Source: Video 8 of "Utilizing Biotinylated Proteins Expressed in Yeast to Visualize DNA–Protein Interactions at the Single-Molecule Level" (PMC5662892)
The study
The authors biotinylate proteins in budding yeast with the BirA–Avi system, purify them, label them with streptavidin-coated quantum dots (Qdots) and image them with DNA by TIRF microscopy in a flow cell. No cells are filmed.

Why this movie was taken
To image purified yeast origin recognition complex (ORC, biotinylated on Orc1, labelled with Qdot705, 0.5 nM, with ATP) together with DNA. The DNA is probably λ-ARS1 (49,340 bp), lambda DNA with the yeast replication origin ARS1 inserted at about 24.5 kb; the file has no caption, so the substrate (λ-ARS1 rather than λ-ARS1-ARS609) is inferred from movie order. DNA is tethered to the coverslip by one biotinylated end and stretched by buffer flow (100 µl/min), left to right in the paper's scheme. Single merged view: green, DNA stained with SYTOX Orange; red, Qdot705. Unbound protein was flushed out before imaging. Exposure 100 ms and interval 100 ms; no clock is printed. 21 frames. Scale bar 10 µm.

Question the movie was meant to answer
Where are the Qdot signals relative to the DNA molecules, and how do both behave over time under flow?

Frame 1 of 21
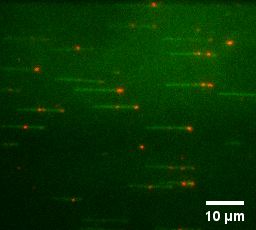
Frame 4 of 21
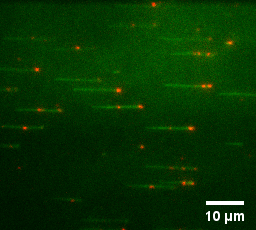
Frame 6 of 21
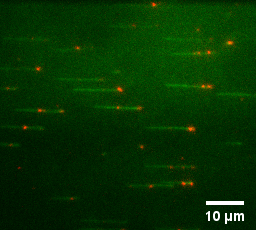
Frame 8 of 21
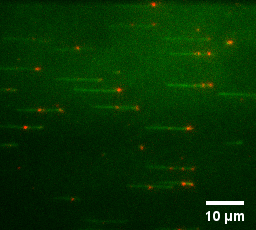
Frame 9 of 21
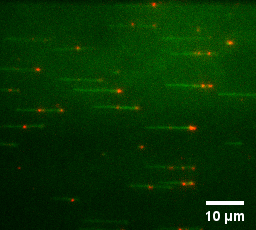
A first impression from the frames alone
ORC seems almost absent from the tethered (upstream) half of the DNAs. Seen: by eye, nearly every Qdot on an extended DNA lies at or beyond about 0.45-0.5 of the visible length (mid-length, about 0.75-0.85, or the end). I see no clear persistent Qdot in the first 40% of any of them. The notes describe where ORC is but not this empty half. Random nonspecific binding should label both halves. Established: lambda DNA has a GC-rich left half and a more AT-rich right half, yeast origins are AT-rich, and tension in a flow-stretched tethered chain is highest near the tether. Inference: either the DNAs share one orientation with the AT-rich half downstream, or ORC, which bends DNA, binds or persists better on low-tension DNA. Reduced access close to the coverslip is a third possibility. If orientation is the cause, the off-centre signals carry sequence information and are not just noise.

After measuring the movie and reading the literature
Replication protein avoids one half of phage DNA
On 13 of 14 stretched DNA strands no yeast origin-binding protein sat on the anchored 40%, most simply because the inserted origin and the most AT-rich stretches lie elsewhere on the DNA, and the source paper already plots this pattern and a test with the DNA turned round.

What is untested comes first. Without native lambda, doubly tethered DNA or a flow series, these movies cannot isolate why one half of the DNA is bare. They show that it is bare, and that the pattern changes when the DNA is turned round.

The yeast origin recognition complex favours AT-rich DNA, and lambda is lopsided: a GC-rich left arm, an AT-rich centre and an AT-rich right end. On 14 DNAs with both ends in view I found 31 Qdot spots; one lay in the first 40% of the length, so 13 of 14 molecules had none there. Uniform binding would give about 12 spots (p = 3.5e-6). Counted by frame, it was 16 upstream against 601 downstream. Synthetic spots of modest brightness placed upstream were all recovered; only very dim ones would escape.

Two other independent fields were available. S11, tethered by the same end but with a second origin insert, is weaker: 6 of 33 spots upstream, on 5 of 13 molecules. S14, tethered by the opposite end, has 17 of 39, on 12 of 16 molecules. Same DNA, opposite tether: per-molecule polarity reverses (-0.69 against +0.63, permutation p = 1.5e-4). S14's slack downstream stretch holds only 3 of 39 spots between 0.65 and 0.92. Tension or surface access alone would not predict that.

Several measurements limit this reading. Nine of the 17 upstream spots in S14 are at the ARS609 insert. Outside it, the two orientations do not differ (4 of 13 against 5 of 16 molecules, p = 1.0). Counting molecules with any upstream spot gives p = 0.067. In the paper's inverted histogram the AT-richer arm is almost empty near the tether. Hence the seen part is that the preferred targets moved with the sequence; that AT content empties a whole arm is inference, and a secondary effect of tension is open.

None of the main finding is new. Fig. 4D shows this field as lambda-ARS1. Fig. 5A plots 342 positions with little below about 23 kb. Fig. S4 gives the AT profile. Fig. 6 is the inverted test that the reader asked for, and the text reads it as AT-rich binding plus reduced stretch at the free end. The nearest other paper opened, PMC9399094, reports stable binding at ARS1 and brief, diffusive binding elsewhere on doubly tethered lambda-ARS1.

Verdict: a correct observation, already plotted and partly controlled for in the source; its likely cause is where the targets lie on a shared orientation.

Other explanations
(1) Tension or bending, ORC binding less on the taut part: about 15% as main cause, and not excluded as a contributor. For: the right arm is sparser near the tether (Fig. 6C, about 2-13 kb) than when downstream (Fig. 5A, about 38-44 kb), by eye and with different inserts; the free end stays occupied after inversion (4 spots on 16 DNAs in S14 against 11 on 14 in S8 and 8 on 13 in S11). Against: ARS609 is bound at about a third from the tether, and S14's slack downstream stretch has 3 of 39 spots. (2) Surface access near the tether: about 6%. Against: S14 has 3 spots within 0.05 of the tether and Fig. 6C about 6% in the first kb; but Qdots stuck on the streptavidin surface could give those. (3) Undetected upstream Qdots: about 1%; spike-in 42/42 at amplitude 15. (4) Wrong ends or chance: about 1%; 342 sites in Fig. 5A agree. (5) Qdots carried downstream by flow: about 2%, not tested by tracking.

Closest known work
PMC5662892 (source, opened): same field, asymmetry plotted, inverted control done; nothing is left as new for the main finding. PMC9399094 (passages opened), nearest other paper opened: ORC on doubly tethered lambda-ARS1; with Cdc6, stable at ARS1, brief and diffusive elsewhere, no second strong ACS motif in lambda. Differs: uniform tension, Cdc6; no comparison of the two arms in the passages read. PMC7998030 (passages opened): ORC on a 21 kb doubly tethered DNA at 2 pN, distribution dominated by the origin. Duzdevich et al. 2015 was not opened (my search did not return it); the source cites it for abundant ORC at AT-rich sites in central lambda and for more AT-rich sites near the right end.

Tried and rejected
Detection failure (spike-in). Threshold dependence. S7 as a replicate: rejected, correlation 0.92-0.94 with the S8 red channel. S8 against S14 as proof of a sequence effect: withdrawn, because S14 carries ARS609. My earlier statement that S11 limits this confound was too strong: outside the ARS609 window S11 and S14 do not differ (4 of 13 against 5 of 16). S8 against S11 does not differ significantly (1 of 31 against 6 of 33, p = 0.11), so the near-total emptiness of S8 may be partly small sample. S11 has two of its six upstream spots on one very bright molecule.

